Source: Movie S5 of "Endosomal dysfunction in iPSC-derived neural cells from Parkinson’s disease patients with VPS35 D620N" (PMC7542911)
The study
The authors made iPSCs from blood cells of Parkinson's disease patients carrying the VPS35 D620N mutation and of healthy controls, and differentiated them into cultures of dopaminergic and other neurons that also contain glial cells. VPS35 is part of the retromer, a complex that sorts cargo at endosomes. They ask whether the mutation affects endosomes.

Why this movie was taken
It is the healthy-control example for early endosomes; a separate movie shows patient cells. Cells at about day 42 of differentiation were given RFP-Rab5a, a marker of early endosomes, by baculovirus and imaged live on a confocal microscope at 37 °C. Cells with long, thin processes were taken as neurons, and vesicles were followed in these neurites. Single panel; RFP-Rab5a is shown in grey. The printed clock runs from 0 to 58.952 s over 60 frames, about 1 s apart. Scale bar 5 µm. The colour bar above the clock is not explained. Which control line is shown is not stated.

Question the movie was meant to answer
How do Rab5a-labelled vesicles in the neurites of control neurons behave over one minute?

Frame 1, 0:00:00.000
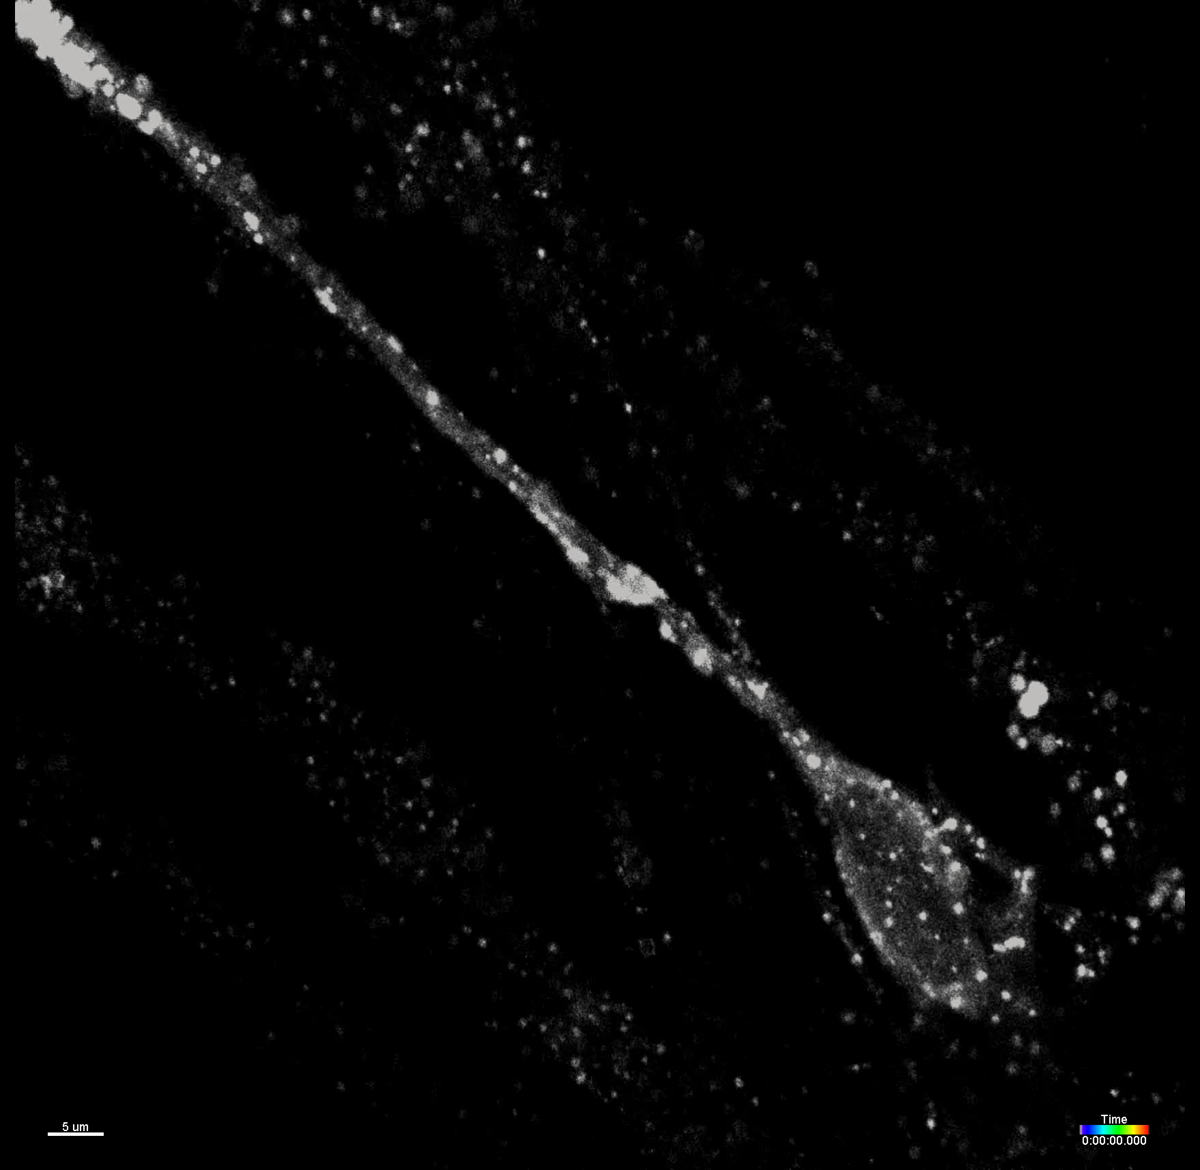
Rab5a is a small GTPase that, in its GTP-bound form, sits on early endosomes, where it recruits the effectors that tether and fuse incoming endocytic vesicles. Cargo is sorted from there to recycling, to degradation, or, through retromer containing VPS35, back to the Golgi or the plasma membrane. In other neurons, dynein and kinesins pull these endosomes along microtubules in bouts broken by pauses, and many stay parked. The minute ahead tests how much of that movement, and any fusion or separation, a healthy neurite shows, as a baseline for VPS35 D620N cells.

Here a tapered cell body sends out one long, largely unbranched process, at least 90 µm before it leaves the field, fitting the authors' criterion for a neuron. Endosomes already populate the whole cell: small separate puncta in the soma, and puncta strung along the neurite. They gather into a dense cluster at a swelling about 25 µm from the soma, and more heavily at the far end, where saturation hides individual vesicles. The fainter haze is probably cytosolic RFP-Rab5a plus out-of-focus endosomes. Dimmer puncta in surrounding cells suggest weaker expression or a different focal depth. The clusters could be stalled traffic, local sorting sites or an overexpression effect; one frame cannot say, nor reveal motion.

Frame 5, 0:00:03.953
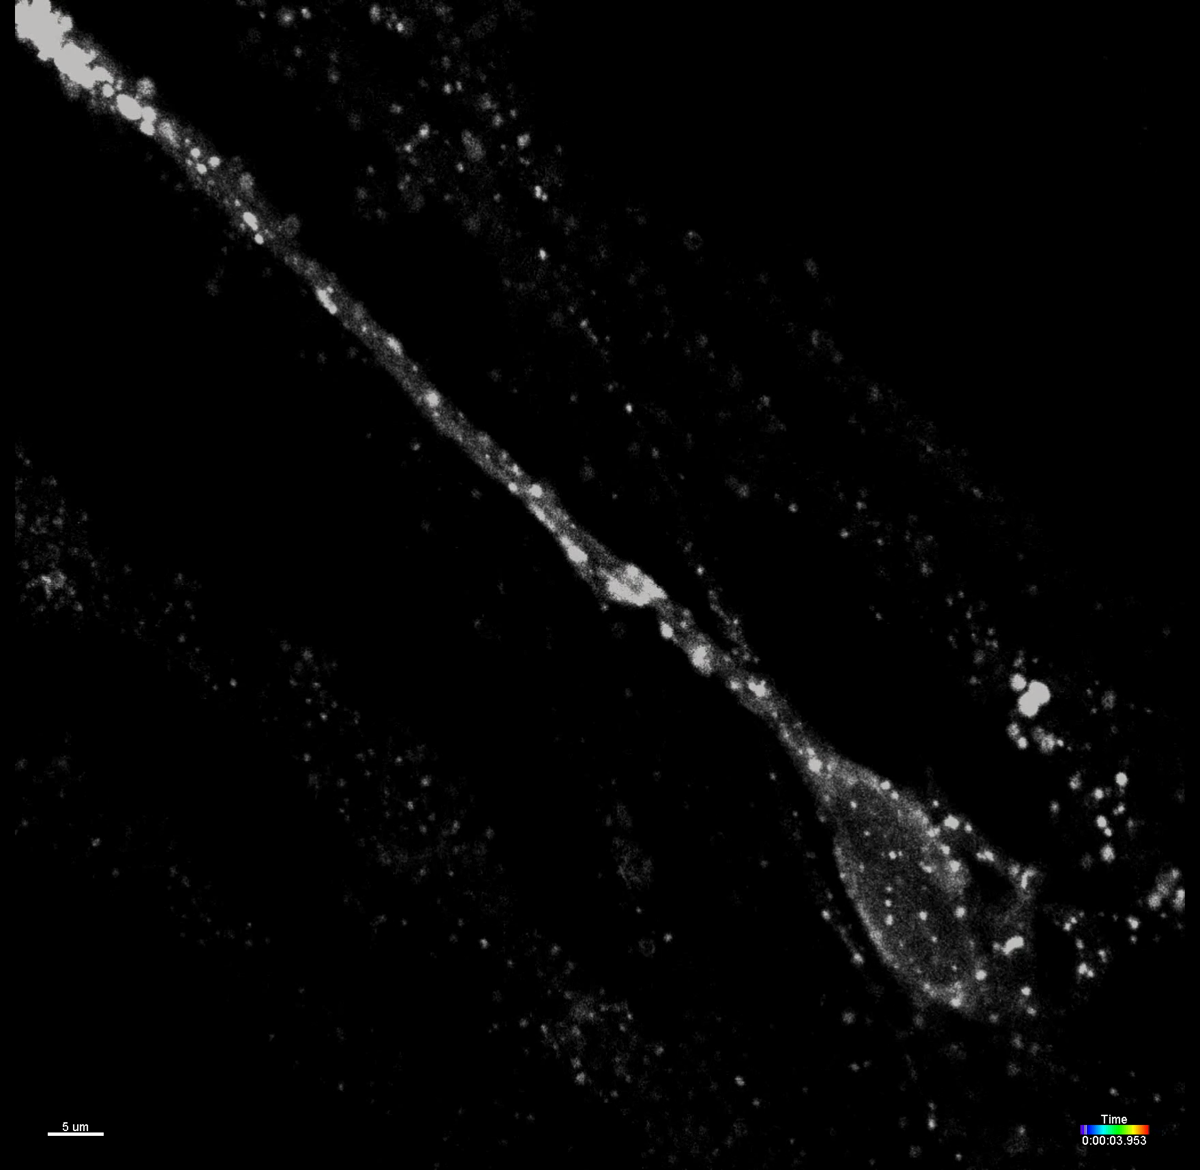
One early endosome makes a directed run toward the cell body while most others stay parked. A bright vesicle in the neurite, on the far side of the swelling, advances in every frame and covers about 4 µm, passing close beside a stationary endosome. Its speed of roughly 1 µm/s and steady direction fit motor-driven transport on microtubules. Dynein is the likely motor if this process is an axon, where microtubules point plus-end-out; in a dendrite, with mixed polarity, a kinesin could also do it (PMC10035078).

The dense cluster in the swelling keeps its place, so those endosomes are held or stalled there even though the track nearby is usable.

At the neurite base, a small punctum moves about 1 µm inward until it touches a larger stationary endosome. It remains a separate spot against its outer side, so this is contact or docking, with no sign that the two have fused. At the soma edge, a thin link between two puncta disappears, perhaps a tubule breaking, but overlap of separate vesicles would look the same.

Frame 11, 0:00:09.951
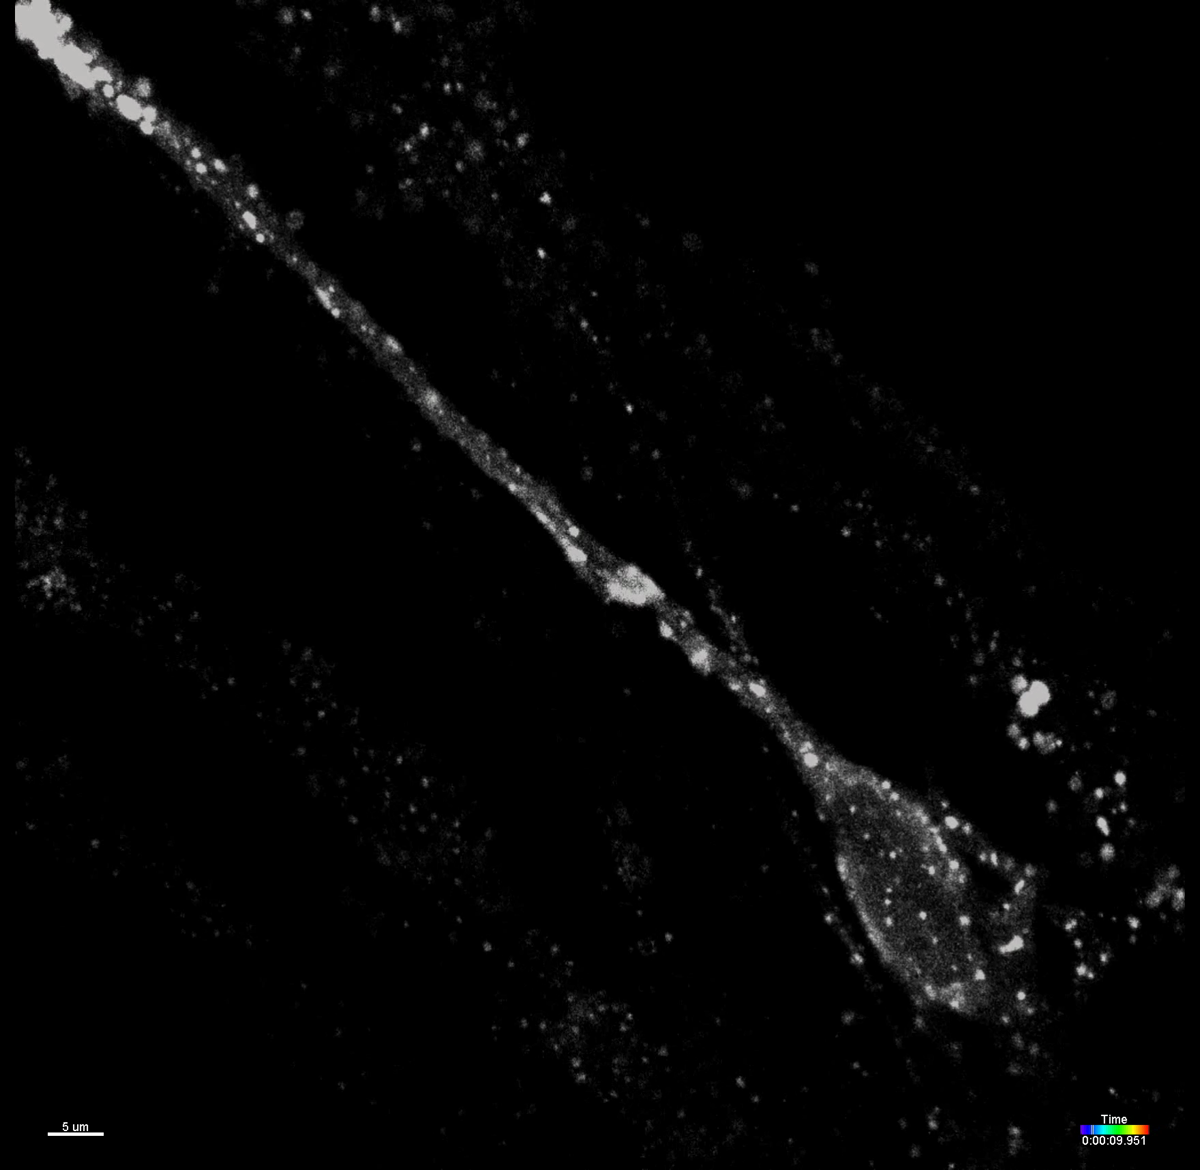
The same early endosome keeps travelling toward the cell body, so its earlier run was part of a longer inward trip. It leaves the stationary endosome it had passed and advances about 5 µm in 6 s, averaging roughly 0.8 to 0.9 µm/s, and now lies about 7 µm short of the swelling. A steady direction over this distance is hard to explain by diffusion and supports microtubule motor transport. In other neurons, such inward movement can bring endocytosed cargo toward the soma.

Far out along the neurite, one member of a parked trio stretches out, and a second later a separate bright endosome lies about 4 µm closer to the soma while three remain behind. A motor may have just pulled a vesicle off or out from behind its parked neighbour; one step cannot say which.

The swelling's cluster and the packed far end hold their places, as do most soma puncta, so parking remains the common state. At the neurite base, the small punctum still sits against the large endosome as a distinct neighbour, about half a micrometre farther out than before. That fits reversible contact better than fusion.

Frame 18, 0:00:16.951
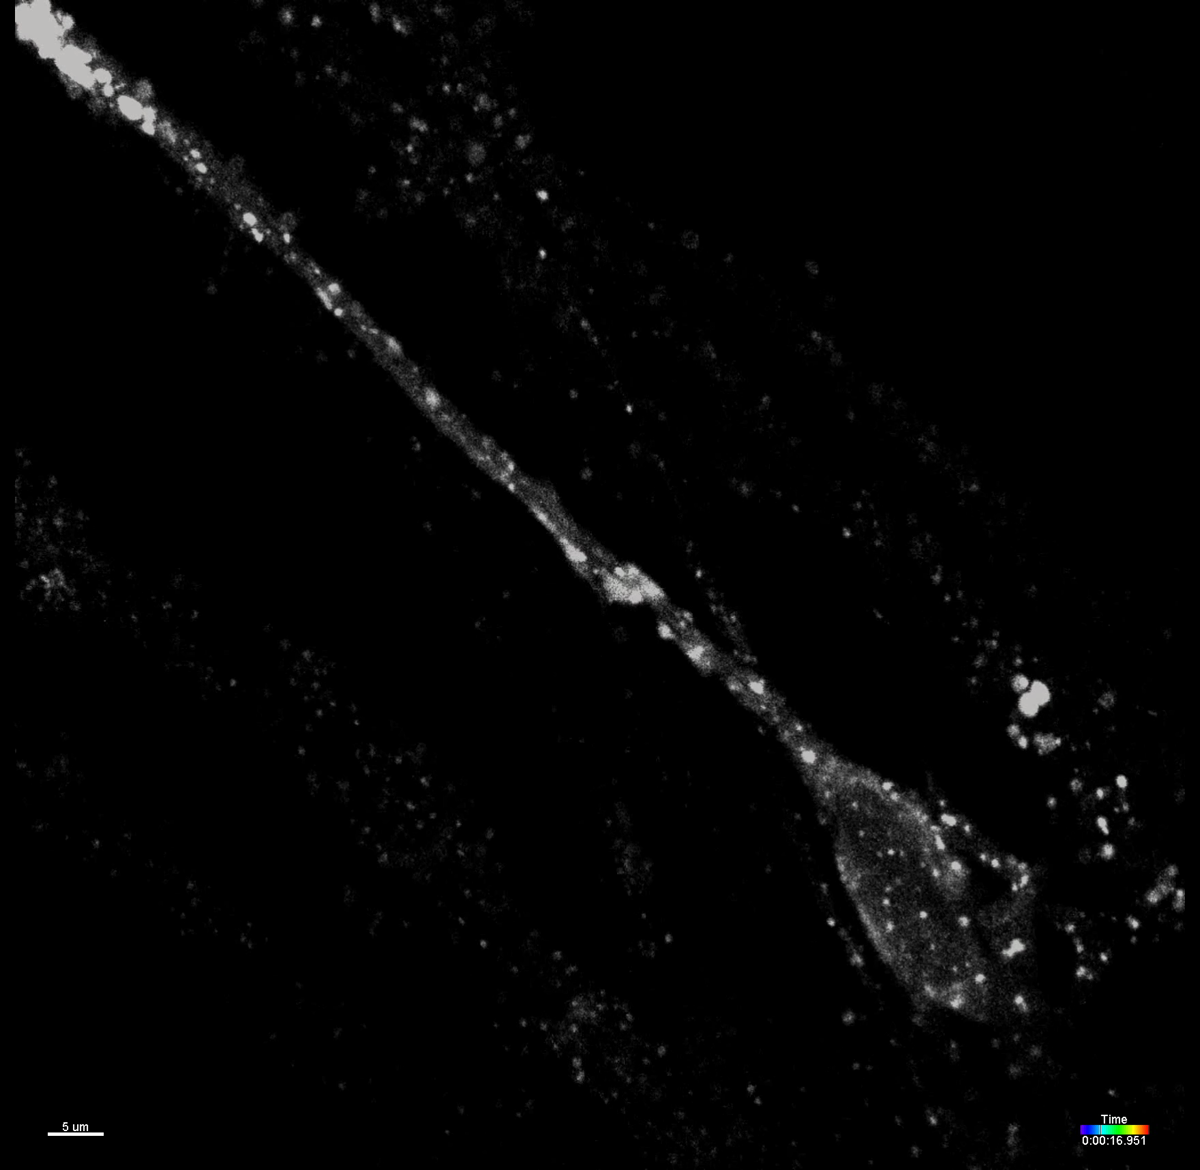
Inward transport intensifies: besides the endosome already followed, three more run toward the cell body in the outer neurite, one after another. The bright one that had appeared soma-side of the parked trio runs about 9 µm in 4 s and parks beside the next cluster; a dimmer one follows it to almost the same place. The trio's outlying member then departs and covers about 8 µm in 3 s, still moving at the end. All travel at roughly 2 to 2.7 µm/s along the same edge of the neurite, which suggests a shared microtubule track and a fast motor. In hippocampal axons, Rab5 endosomes have a fast inward component averaging about 1.9 µm/s (PMC6385319). A parked endosome can thus switch to fast transport within a second.

The slower runner advances about 5.5 µm in 7 s (nearly 0.8 µm/s) and reaches the upper edge of the swelling, where it begins to overlap the cluster. It might dock, fuse or pass; whether it emerges on the soma side is the test.

At the neurite base, the small punctum leaves the large endosome and moves about 1.5 µm outward, so their contact was transient. The large endosome and most soma puncta remain nearly stationary.

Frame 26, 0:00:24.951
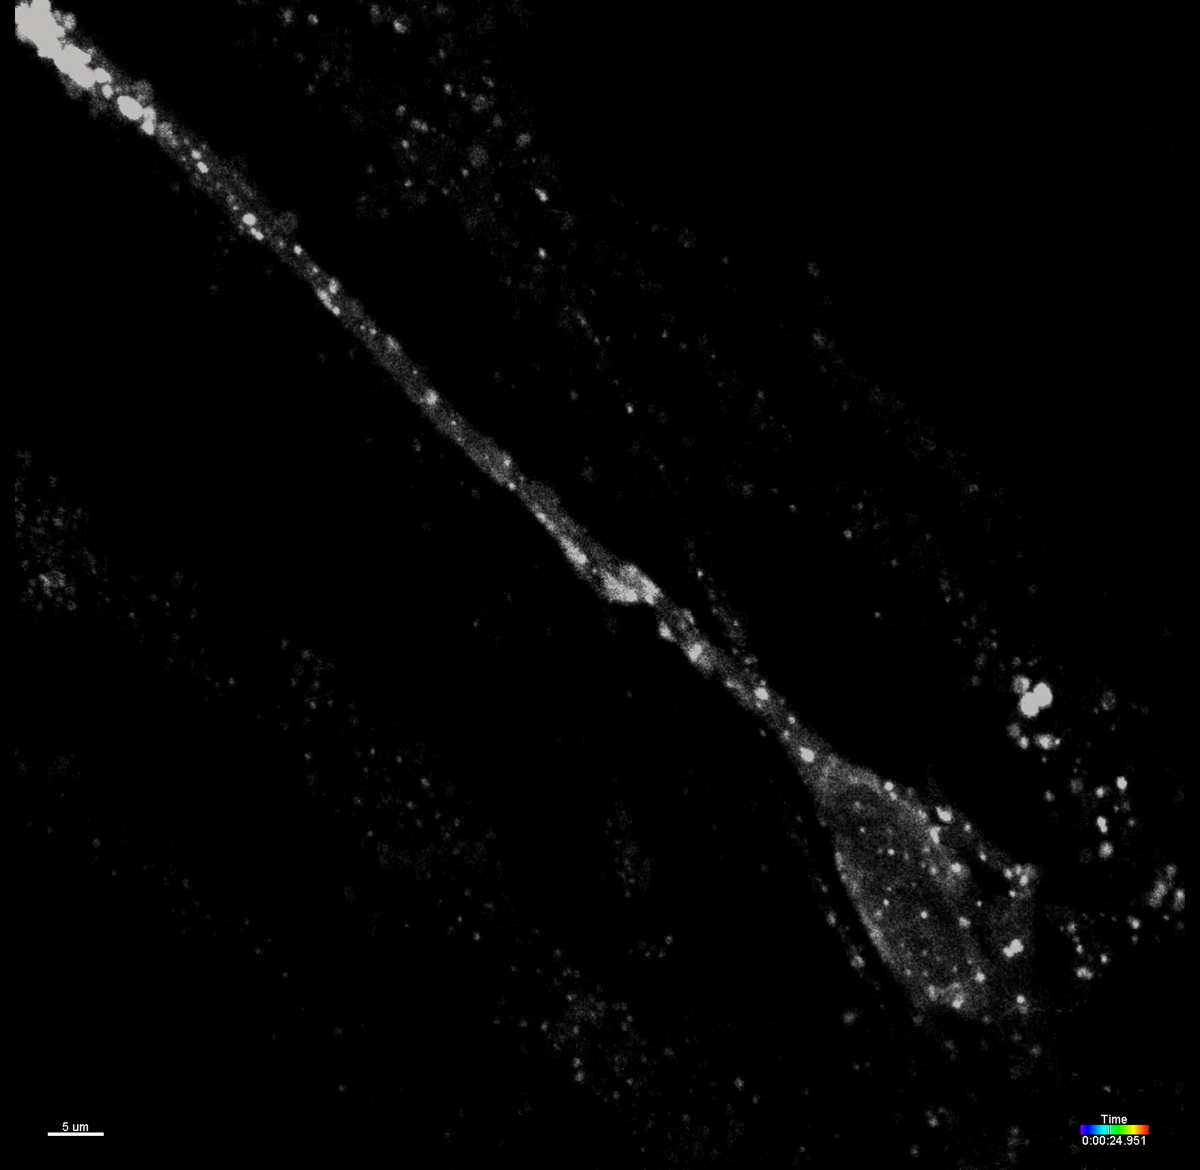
The early endosome that entered the swelling probably crosses its crowd and then stops at the far edge. A bright spot can be followed in small steps from the outer edge, through the cluster, to the soma-side edge: about 4 µm in 5 s, the same pace as the run outside. It then stays there for about 3 s, still against the cluster. Passage therefore fits better than fusion with the first endosomes it met, although overlap leaves its identity likely rather than certain.

In the outer neurite, the last fast runner goes about 2 µm farther and parks just short of the group its predecessors joined. Rapid running gives way to a halt within a second or two, which fits motor disengagement, a track ending or tethering.

Between the swelling and the soma, one bright endosome edges about 0.7 µm inward, far slower than any run. The small punctum that had left the large endosome at the neurite base creeps another 1 µm outward. Short, opposing shifts like these fit tethering or brief motor engagement.

At the soma edge, a loose string of puncta becomes two compact, brighter bodies. Clustering or homotypic fusion, which Rab5 effectors promote in other cells, could do this, but so could small focal changes.

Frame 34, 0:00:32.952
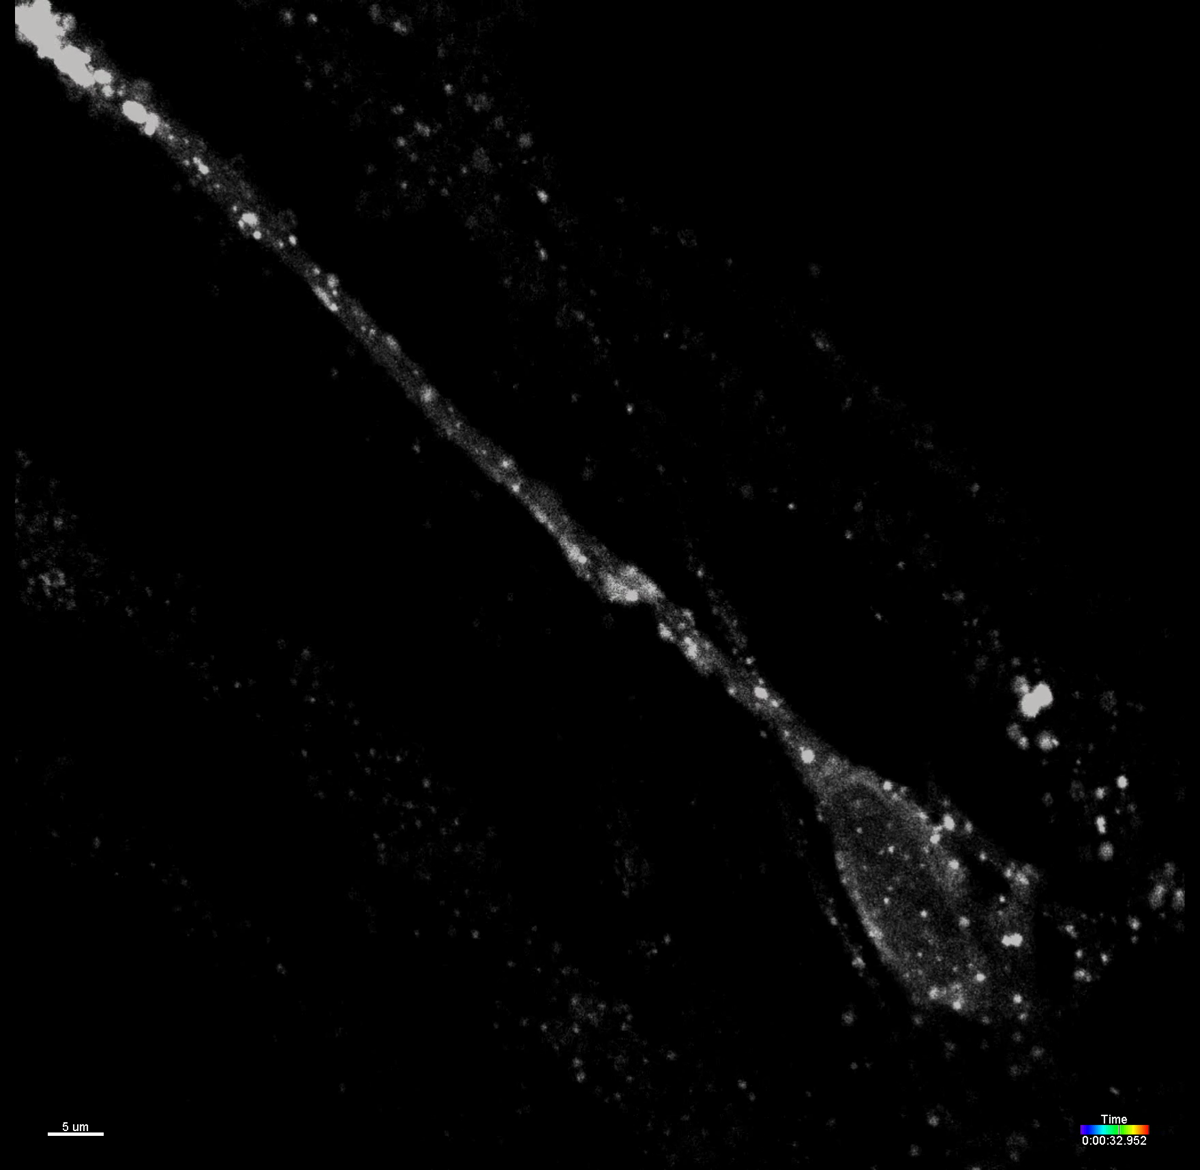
A moving early endosome leaves the swelling on the soma side, so the crowded cluster does not trap everything that enters it. The vesicle waiting at the soma-side edge pulls clear and runs about 5 µm in 4 s (1.1 to 1.8 µm/s), passing between parked endosomes before it stops against the next bright group. It is probably the first runner, which had been seen to reach that edge; an exchange of vesicles within the swelling cannot be fully excluded. Its run after a pause fits a motor that re-engaged its track. Its arrival makes the group beyond the swelling look like several adjoining puncta; the vesicles stay separate, with no clear fusion.

Near the neurite base, the small outward-moving punctum jumps nearly 2 µm farther from the soma in a couple of seconds, then slows. Its stepwise progress is directed over the whole trip, so outward transport also operates here.

The large endosome at the neurite base stays in place. Toward the rear of the soma, a closely apposed pair turns while staying together, which suggests tethering. The two bodies at the soma edge remain separate, giving no support for their fusion with each other.

